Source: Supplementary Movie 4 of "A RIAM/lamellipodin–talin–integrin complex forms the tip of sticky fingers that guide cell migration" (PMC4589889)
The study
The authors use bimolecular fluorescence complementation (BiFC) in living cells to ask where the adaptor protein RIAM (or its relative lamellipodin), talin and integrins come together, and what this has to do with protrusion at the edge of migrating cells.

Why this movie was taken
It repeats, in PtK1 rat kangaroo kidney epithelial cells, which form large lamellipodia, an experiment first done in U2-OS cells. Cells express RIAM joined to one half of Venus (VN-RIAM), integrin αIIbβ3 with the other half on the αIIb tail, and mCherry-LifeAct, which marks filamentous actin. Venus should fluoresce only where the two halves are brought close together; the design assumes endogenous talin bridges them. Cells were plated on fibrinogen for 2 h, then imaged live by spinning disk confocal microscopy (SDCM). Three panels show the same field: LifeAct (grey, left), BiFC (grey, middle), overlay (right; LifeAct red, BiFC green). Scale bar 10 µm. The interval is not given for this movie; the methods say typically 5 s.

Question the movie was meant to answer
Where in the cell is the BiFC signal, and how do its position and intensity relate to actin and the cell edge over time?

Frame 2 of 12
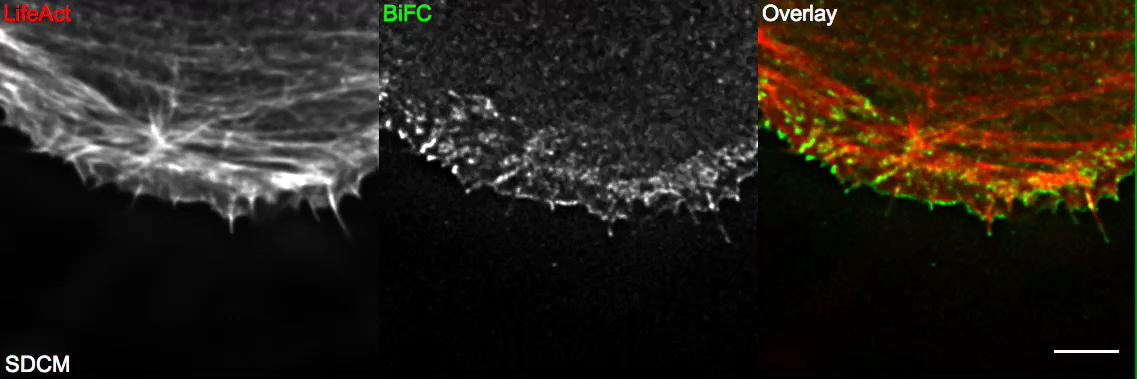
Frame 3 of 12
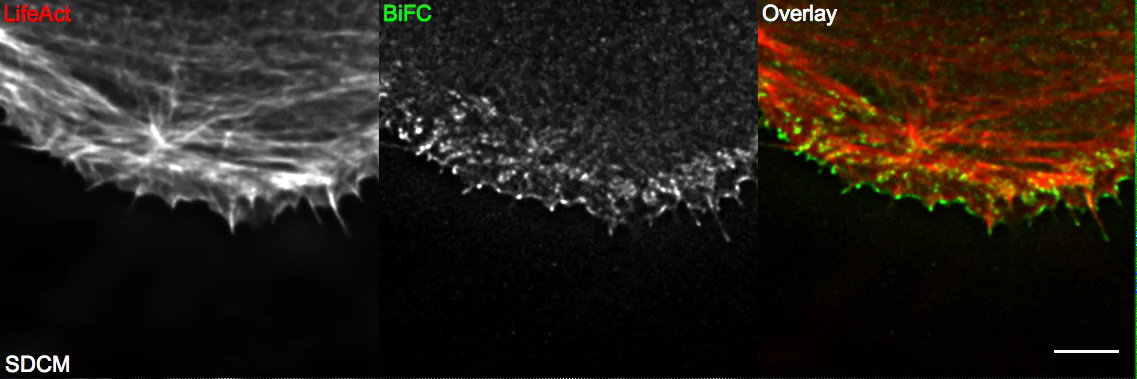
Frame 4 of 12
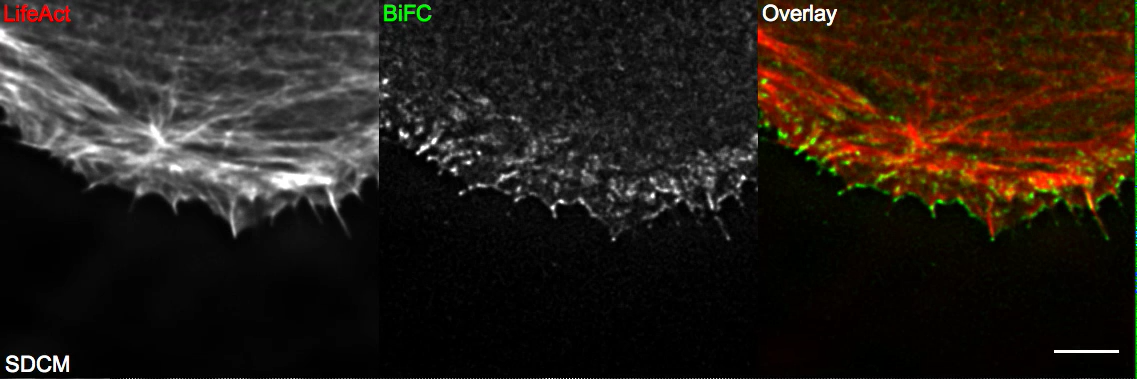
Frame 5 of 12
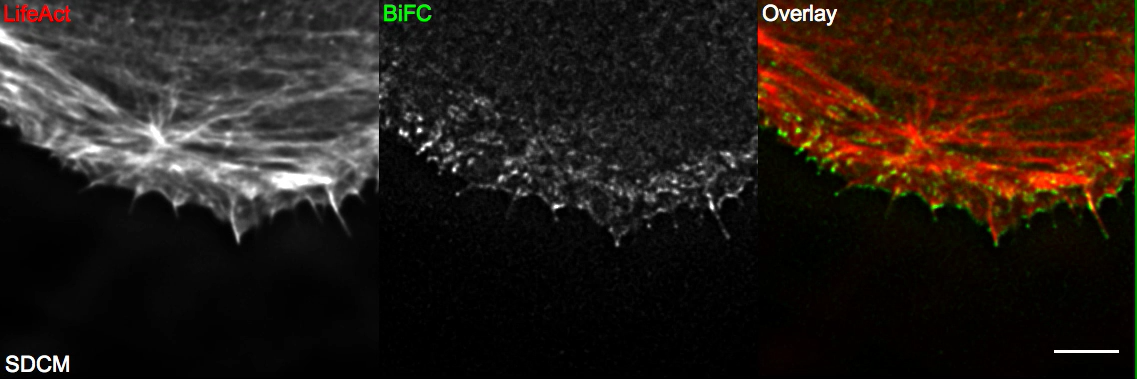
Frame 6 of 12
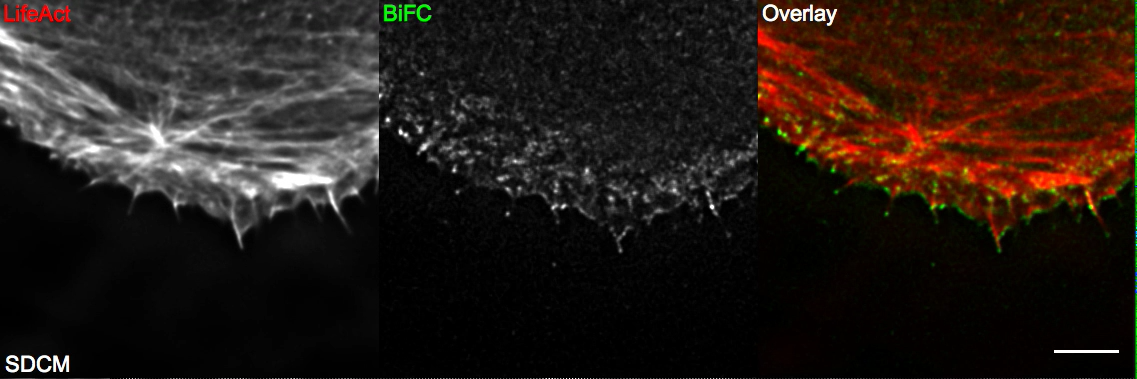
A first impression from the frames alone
The advancing edge leaves a RIAM–integrin line behind as a footprint of its old position. In the frames, the bright Venus arc lining the old edge stays roughly in place, broken but recognisable, while LifeAct-marked cytoplasm moves about 2 µm past it. The new rim carries only a weak line, with a Venus-poor zone between the two. Known: ligand-bound integrins can be held by the matrix, and joined Venus halves do not readily separate. Inference: much of the edge-lining pool is fixed to fibrinogen rather than riding with the membrane. The leading edge would then need fresh complex or a mobile fraction, which complicates a picture of complexes being pushed forward at the front. A ruffle settling over a static ventral line could look the same.

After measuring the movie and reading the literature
One bright line stays while a sheet grows past
In one recess of one cell, a bright RIAM–integrin line stayed in place while a thin sheet of the cell grew about 2.5–3 µm past it and gained its own line; most other advancing edges in this movie did not keep such a line, and what holds this one is untested.

What could not be shown comes first. No marker here tells whether integrin is bound to fibrinogen, and no height information tells a growing sheet from a settling ruffle. The one general test of my preferred cause, that a fixed actin bundle keeps the line, gave no consistent answer: positive in the main movie at one threshold, absent at another, and opposite in Movie 5.

What is seen is one event in one recess of one cell. A concave Venus arc stays within about one pixel for 12 frames, with field drift under 0.4 pixel. In its cleanest columns the arc coincided with the actin edge in frame 1. A dim sheet lay beyond it in frame 2 and a fuller one in frame 3, with a rim about 2.5-3 µm further out and a Venus-poor gap between. In those columns the arc itself fades by frame 7.

Two details fail. The new rim is weak only in frame 2 and equals the arc by frame 6. On the left of the recess a faint actin sheet was ahead of the arc from frame 1.

Is this how the edge behaves? In this movie mostly not: 3 of 12 overrun segments with a line kept one, or 1 of 8 at a lower threshold, close to interior null lines. In Movie 3 it was 2 of 12. Movie 5, also PtK1, kept lines in 28 of 66 segments against 17 of 126 null lines. These windows overlap and come from one ruffling cell per movie, but the result goes against saying that the line simply moves on. Edge pixels also keep some memory in both PtK1 movies, and ridges reappear near the old position in the adjoining recess. A double line in Movie 5 that I first took as a repeat was an interior line, not an old edge.

So "much of the pool is fixed to fibrinogen" is untested as a cause and too wide as a count; that some signal stays is supported. In this recess a static bundle lies just inside the arc, which resembles the festooned lamellum border with protrusion from a base in PMC2535565. I give that account 45%, matrix anchoring 25% and a settling ruffle 20%. Figures 1, 2, 7, 8 and Supplementary Figure 6 show no such event, and the text passages read do not mention it. What is left as new is small: one RIAM–integrin line passed by a sheet.

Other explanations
A. Line held by integrin bound to fibrinogen, the reader's cause (about 25%). For: 1-px stability; Movie 5 keeps lines above null (28 of 66 vs 17 of 126), mainly where actin is low, which fits anchoring no worse than a bundle; LIBS1, a ligand-occupied form, can coexist with BiFC. Against "much of the pool": 3 of 12 and 1 of 8 here, 2 of 12 in Movie 3; on average no clear ridge is left. D119A ventral texture is as persistent as wild type (lag-6 correlation 0.35-0.50 vs 0.33-0.56), a weak control in unspread cells. The needed tests (single-particle tracking, photoconversion, D119A in a spread advancing cell) cannot be run from these movies.
B. Ruffle settling over an existing ventral line (about 20%). For: dim sheet ahead of the arc in frames 1-2, sudden brightening in frame 3. Against: LifeAct is only 14-20 beyond the arc at x 278-288 in frame 1. Height cannot be read.
C. Irreversible Venus reporting old contacts (about 8% alone). For: could prolong any line. Against: predicts wider retention than seen here and in Movie 3.
D. Drift, bleaching or splice (under 2%): drift under 0.4 px, and bleaching cannot make a second line.

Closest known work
PMC2535565 (opened, passages), nearest: the lamellipodium/lamellum border is a festooned line of inward-curving segments with apexes at adhesions, and the lamellipodium then protrudes from the new base; most leading-edge focal adhesions are cited as stationary. Same: a concave border with a sheet growing beyond it. Differs: paxillin and actin flow, no RIAM–integrin reporter. Left as new: only that a RIAM–integrin BiFC line can lie on such a border and be passed, in one recess.
PMC4167701 (opened, passages): β3-integrin filopodial adhesions overrun by a lamellipodium. Differs: shaft adhesions in fibroblasts on fibronectin.
PMC4589889 (source, opened): edge BiFC and nascent-adhesion RIAM/talin; no retained line found.
PMC3206032 and PMC12871151: abstracts only.

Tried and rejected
I first took the Movie 5 frames 26-28 double line as a repeat. Aligned to the frame-25 edge, its inner line was already about 16 px inside the edge in frame 25 (Venus 106 at d=-16), and the true old rim (76 at d=-2) left no clear ridge in frames 26-28 (49, 50, 43). It is a static interior line, so it is dropped as a repeat.
The first Venus-mask detector missed the arc because its mask included the sheet; its counts (main 2 of 13, 4 of 17, 0 of 23; Movie 5 31 of 116, 28 of 150, 31 of 154; Movie 3 1 of 7, 0 of 18, 1 of 21) are reported but not relied on. Mask averages can also include dim sheets; their before/after rho (main 0.32-0.78, Movie 5 0.47-0.68, Movie 3 0.05-0.17) shows some memory in PtK1 cells, which goes against a clean "line always moves" reading. Call-38 windows overlap in time, so its counts and p values are not independent.
The bundle rule failed as a general rule. D119A texture is kept only as weak evidence.

